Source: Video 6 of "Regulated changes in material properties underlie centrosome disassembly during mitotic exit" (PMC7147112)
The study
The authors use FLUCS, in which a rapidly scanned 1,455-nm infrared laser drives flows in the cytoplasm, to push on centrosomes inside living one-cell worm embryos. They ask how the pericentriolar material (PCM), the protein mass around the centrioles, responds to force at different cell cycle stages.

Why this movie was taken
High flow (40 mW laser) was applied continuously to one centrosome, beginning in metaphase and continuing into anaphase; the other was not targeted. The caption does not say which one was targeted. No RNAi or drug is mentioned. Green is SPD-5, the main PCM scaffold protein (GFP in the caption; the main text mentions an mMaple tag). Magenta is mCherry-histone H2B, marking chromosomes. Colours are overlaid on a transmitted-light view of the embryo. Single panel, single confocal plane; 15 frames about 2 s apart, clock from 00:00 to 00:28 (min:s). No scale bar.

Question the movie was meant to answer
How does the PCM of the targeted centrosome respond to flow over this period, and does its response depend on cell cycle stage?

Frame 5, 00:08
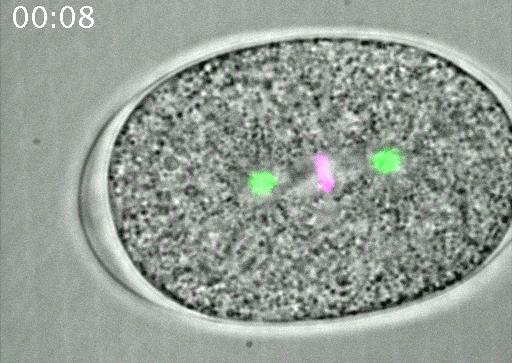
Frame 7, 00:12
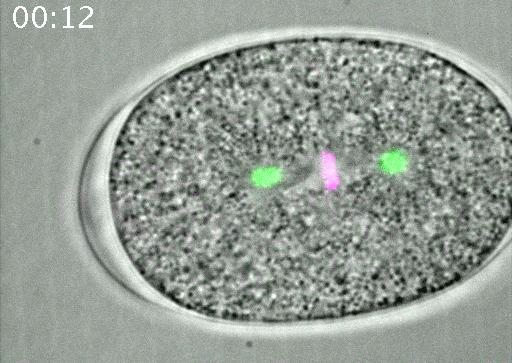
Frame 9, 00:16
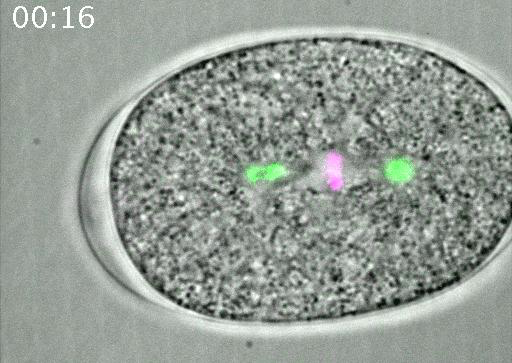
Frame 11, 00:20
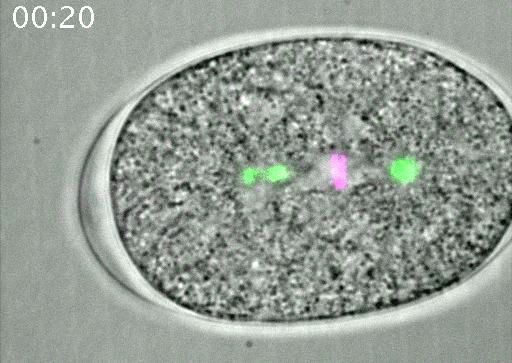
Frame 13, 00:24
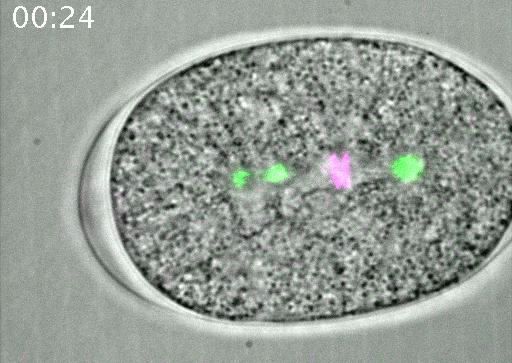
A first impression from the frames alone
PCM loaded across the spindle stretches and splits along the spindle axis. Frames: granules first stream across the spindle through this centrosome and the whole mass shifts sideways, yet SPD-5 elongates, necks and divides almost parallel to the pole-to-pole axis. A passive droplet smeared by flow should trail downstream. Inference: flow may weaken or soften the scaffold (shear, or local heating) while spindle microtubules on one side and dynein-pulled astral microtubules on the other set the fracture direction. Alternatives are a later turn of the local flow toward the gap, or a preset weak plane between separating centrioles.

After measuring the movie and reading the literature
Pushed centrosome splits at right angles to flow
When a laser-driven flow crosses one end of the dividing spindle, the protein mass there stretches and breaks roughly along the spindle, at right angles to the flow; the paper itself reports this, measures it and explains it by microtubule pulling.

What could not be tested comes first: none of these movies varies the scan direction, removes microtubules or marks centrioles. V5, the one movie with a different split axis, did not reveal its scan line. The cause is therefore taken from the paper, not from the pixels.

The observation is real in this one embryo. The targeted centrosome, identified from the scan arrow in Fig. S1D, is nearly round until frame 5, stretches to an aspect ratio of 3.2 by frame 11, and is two pieces by frame 12. Its axis lies at 4-9 degrees, close to the pole-to-pole line. The other centrosome does not change, and outside specks mostly stay put.

I ran the first reader's proposed test. Granules are still, then a jet runs straight down below the target between frames 4 and 6, across the spindle. As elongation begins, the cytoplasm around the PCM is slightly compressed along the spindle, then shows no significant stretch, while the PCM stretches at 0.10-0.12 per frame. Some evidence goes the other way: from frame 8 the cytoplasm extends along the spindle, at 0.016-0.018 per frame, alongside a rotational shear. That is several times too weak to explain the PCM, and may partly be drag by the moving fragments (inference). The target also moves against the jet, not with it.

Video 4 repeats this in anaphase, with PCM at 0.165-0.301 and cytoplasm at 0.006-0.039 per frame before and at the split. So the split runs across the flow in 2 of 2 movies where both could be measured. In metaphase (V3) the PCM elongates mildly and does not split; in prometaphase (V2) it does not split; in telophase (V5) it splits near-perpendicular to the spindle, so 'along the spindle' is not a general rule.

None of this is new. The paper set flow at right angles to microtubule tension, drew the split in Fig. 1C and defined deformation as lengthening orthogonal to flow. It found slower stretching and no anaphase fracture after gpr-1/2 depletion, no stretching in nocodazole, and no significant effect of heat alone. Flow-weakening plus microtubule pulling is thus supported; heating is not; the roles of spindle-side microtubules and a centriole plane remain untested. Related work already ties PCM rupture to cortical pulling.

One timing caveat is left: stretch starts 10-12 s before the chromosomes visibly part. With one embryo, and about 0.12 fracture reported for wild-type metaphase, this is weak.

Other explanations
1. Flow turned along the spindle and smeared the PCM (about 6%). For: shear along the spindle in f7->f10 and cytoplasmic extension from f8->9. Against: PCM elongation starts while the jet is vertical and local strain is compressive or zero along the spindle; shear of 0.04 gives at most 0.02/frame at 45 deg, versus about 0.12 at about 8 deg. Late leftward motion of 4-5 px/frame beside the outer fragment equals that fragment's speed, as expected if the fragment drags cytoplasm (inference).
2. Local heating softens PCM (about 3%). Against: 10-kHz bidirectional 40-mW control. Not tested in the movies given.
3. Preset weak plane between centrioles (about 2% as main cause). No centriole marker, so untested; nocodazole result says force is needed.
4. Focus, drift or display artefact (<1%). Against: static specks, intact second centrosome, repeat in V4.

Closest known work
Nearest: PMC7147112 (source; opened, read in part): same movie, same finding, same explanation. What is left: it does not remark that stretch in Video 6 precedes visible sister separation, and I saw no map of local cytoplasmic strain around the PCM in the parts read.
PMC5829501 (Enos 2017, passages opened): cortical pulling helps disassemble PCM; posterior PCM deforms mainly along the embryo short axis at mitotic exit (a possible reason for V5's axis); nocodazole lets PCM relax. No imposed flow.
PMC6684319 (Magescas 2019, passages opened): cortical forces rupture SPD-5 into packets; no FLUCS.
PMC12677620 (2025, passages opened): SPD-5 phosphorylation tunes resistance to pulling; cites this FLUCS result.
PMC10921949 (search opening only, not opened): coiled-coil interactions and PCM strength.

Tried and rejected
Passive smearing: disfavoured by strain maps in V6 and V4. Drift or repeated frames: rejected. V5 as test of whether split axis follows scan direction: scan line unresolved, so undecided. V3 strain fits at f12->13 and f14->15 are unusable (stage jumps, only 39-42 vectors). My earlier statement that cytoplasm extends along the spindle only from f10 was too strong; the extension is significant from f8->9.

